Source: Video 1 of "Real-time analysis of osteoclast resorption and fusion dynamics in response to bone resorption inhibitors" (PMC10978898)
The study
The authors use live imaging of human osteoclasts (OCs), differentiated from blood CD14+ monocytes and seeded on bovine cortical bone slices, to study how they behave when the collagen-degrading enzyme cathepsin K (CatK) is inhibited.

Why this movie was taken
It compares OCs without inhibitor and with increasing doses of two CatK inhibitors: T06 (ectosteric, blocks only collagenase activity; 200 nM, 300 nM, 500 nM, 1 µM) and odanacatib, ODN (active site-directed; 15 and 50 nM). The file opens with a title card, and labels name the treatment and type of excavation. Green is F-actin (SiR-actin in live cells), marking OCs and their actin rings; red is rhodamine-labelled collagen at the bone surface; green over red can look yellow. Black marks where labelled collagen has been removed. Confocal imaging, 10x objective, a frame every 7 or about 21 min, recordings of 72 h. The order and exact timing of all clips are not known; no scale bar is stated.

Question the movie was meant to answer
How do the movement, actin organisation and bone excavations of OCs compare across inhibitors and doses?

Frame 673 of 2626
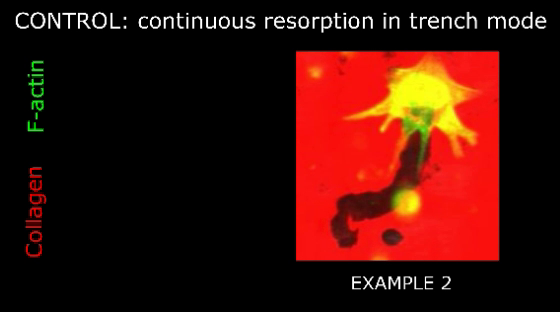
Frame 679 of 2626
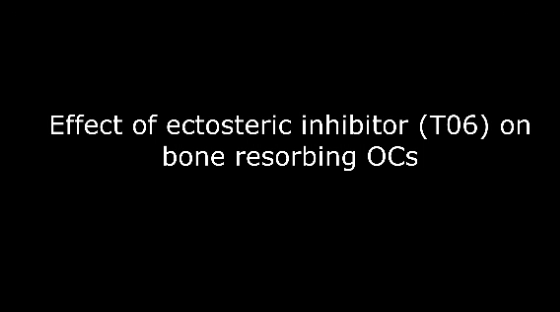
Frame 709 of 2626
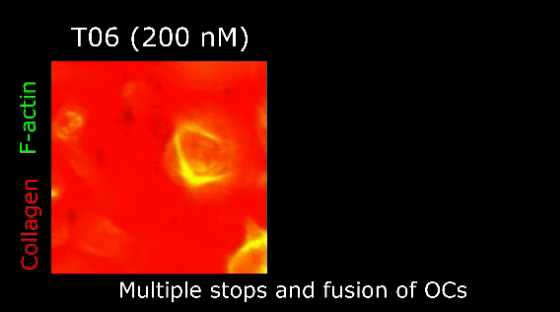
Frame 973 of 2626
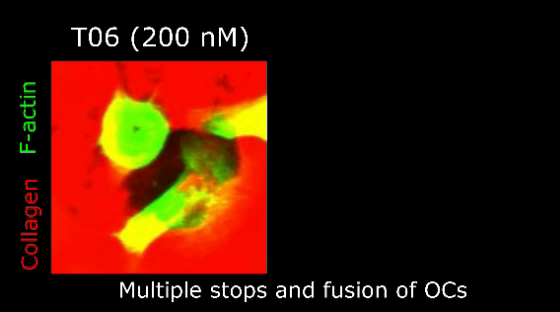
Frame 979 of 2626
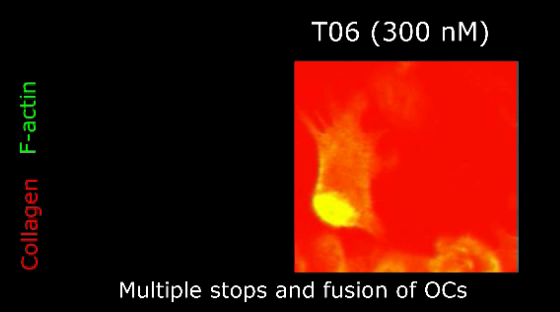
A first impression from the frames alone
Small or slender cells repeatedly occupy bone that an osteoclast has just excavated. Seen: a rounded cell sits at the start of the second untreated trench (524), then on its later bend (673). At 300 nM T06 a small ring-like cell lies at one old small pit (1122), and actin-positive bodies overlie another old pit and enter the two-lobed pit (1196-1237). An actin-rich cell reaches the first patch at 200 nM (972), and a slender cell spans the exposed pit at 500 nM (1609). None clearly enlarges the excavation. The notes treated each as drift or contact, but the recurrence suggests attraction. From other work, mononuclear reversal cells enter resorption lacunae and remove leftover collagen; here, monocyte-lineage cells may respond to exposed or partly digested collagen, to tracks left by the osteoclast, or to pit topography. Chance contact in crowded fields is the main alternative.

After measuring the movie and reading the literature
Small cells over old bone pits: no excess
Small round cells do pass over bone that an osteoclast has just dug out, but across fifteen clips they were not detectably more common there than on nearby intact bone, and the most striking visitor kept moving on and off the trench.

Osteoclasts leave trenches and pits that look black once labelled collagen is gone. The first reader saw small cells over several of them and suggested attraction. The visits are real. A general excess is not: small bodies cover excavations more than nearby free bone in only 7 of 15 measurable clips.

That count comes from five movies with a spatial-shift null and with large osteoclasts masked out. Mean cover was 0.023 on excavations and 0.017 elsewhere, median ratio 0.64, paired p=0.80. Two clips passed p<0.05. One is the second untreated clip (5.28, p=0.021), one of the fields that prompted the idea. The other, a 200 nM pit in Video S1, reflects stationary actin specks by eye. Results that lean the other way are ODN 15 nM (1.40, p=0.08) and 500 nM T06 in a looser first analysis (5.64, p=0.017, six frames); the stricter analysis could not test 500 nM. Two other early excesses were pieces of the osteoclast and vanished when its outline was excluded.

In the second untreated clip a bright round body lies over the trench in 15 of 29 segmented frames and mostly or wholly off it in 14. It moves by close to a trench width between samples, so it lingers near the trench but does not settle. I first took its displaced red and green images as a sign of rapid motion; that test is confounded, because a green rim is visible only over the trench, and I withdraw it. At 300 nM the visits are brief; at 200 and 500 nM they come in the last frames, too late to judge dwell.

The best case for retention is in Video 2: a compact body appears in the old trench at frame 239 and stays to the end. A similar body, perhaps the same one, had stayed on intact bone for about 100 frames just before. Long dwell is therefore not specific to excavations, though trapping in a hollow remains possible for this single case.

Cell identity, height above bone and residual collagen cannot be tested here, and sites were not compared before excavation. Only CD14+ monocyte-derived cells were seeded, so reversal cells of the osteoblast lineage are not expected. Figures 1 and 4 show these bodies without comment in the parts I read. A related time-lapse study of osteoblast-lineage cells found that they do occupy pits and trenches, more so when cathepsin K is inhibited. That concerns another cell type and leaves this observation without support as attraction. Chance contact is the best reading.

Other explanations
1. Attraction to exposed collagen, tracks or topography (about 8%). For: control example 2, ODN 15 nM trend, the brief 500 nM visit, and published preference of osteoblast-lineage cells for pits. Against: pooled test; ratios below 0.5 in control example 1, T06 200 nM, S1 example 1, S2 series, V2 pit, V2 T300 and V5 control (7 of 15); the S1 example 2 pit stays free of visiting cells for most frames.
2. Passive trapping in a hollow (about 10%). For: the Video 2 body stays within a few pixels in the trench, 256-304. Against: a similar body is as persistent on flat bone; the control example 2 disc leaves repeatedly. Single case.
3. Reversal-cell-like cleaning (about 2%). Against: only CD14+ monocyte-derived cells were seeded. No enlargement seen by eye; residue not measured.
4. Osteoclasts returning or fusing, which the paper describes; may explain the larger actin-rich cells at 200 and 500 nM. Identity unmarked.
5. Detection artefact: pieces of the osteoclast or static debris counted as small cells. Shown for T06 200 nM and V2 T300, whose ratios fell from 3.72 and 3.48 to 0.00 and 0.42 when hulls were excluded.

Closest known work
Nearest: PMC12266958 (opened, passages). Time-lapse of osteoclasts with osteoblast-lineage cells on bone, with T06 and ODN; it counts visits and time spent in pits and trenches, finds pits preferred over trenches and occupancy raised by CatK inhibition, also on pre-resorbed bone, and proposes residual collagen as the cause. Same: occupancy of excavations in the same kind of assay. Differs: osteoblast-lineage cells. What would be left as new is the same behaviour in monocyte-lineage cells, and that is not shown here.
PMC5482982 (opened, passages): time-lapse of pits and trenches; no attraction of small cells in the passages returned.
PMC10978898 (opened): source.
PMC6542781 and PMC7460581 (abstract openings only): osteopontin and glycans in lacunae; clearance of resorption products.

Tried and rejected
First segmentation suggested enrichment in T06 200 nM, V2 T300, T06 500 nM and S1 example 2. Excluding hulls of large cells and bodies under 80 px removed the first two, left 500 nM untestable, and left S1 example 2, judged debris by eye. Red/green offset as a motion test: rejected as confounded by trench geometry. Automatic tracking of the Video 2 body failed at 232-248, so continuity between bone and trench is by eye only. Limits: masks in S1 and S2 include some dim bone; red-only bodies not counted; clips chosen by the authors; clips are not independent donors; saturated display colours.

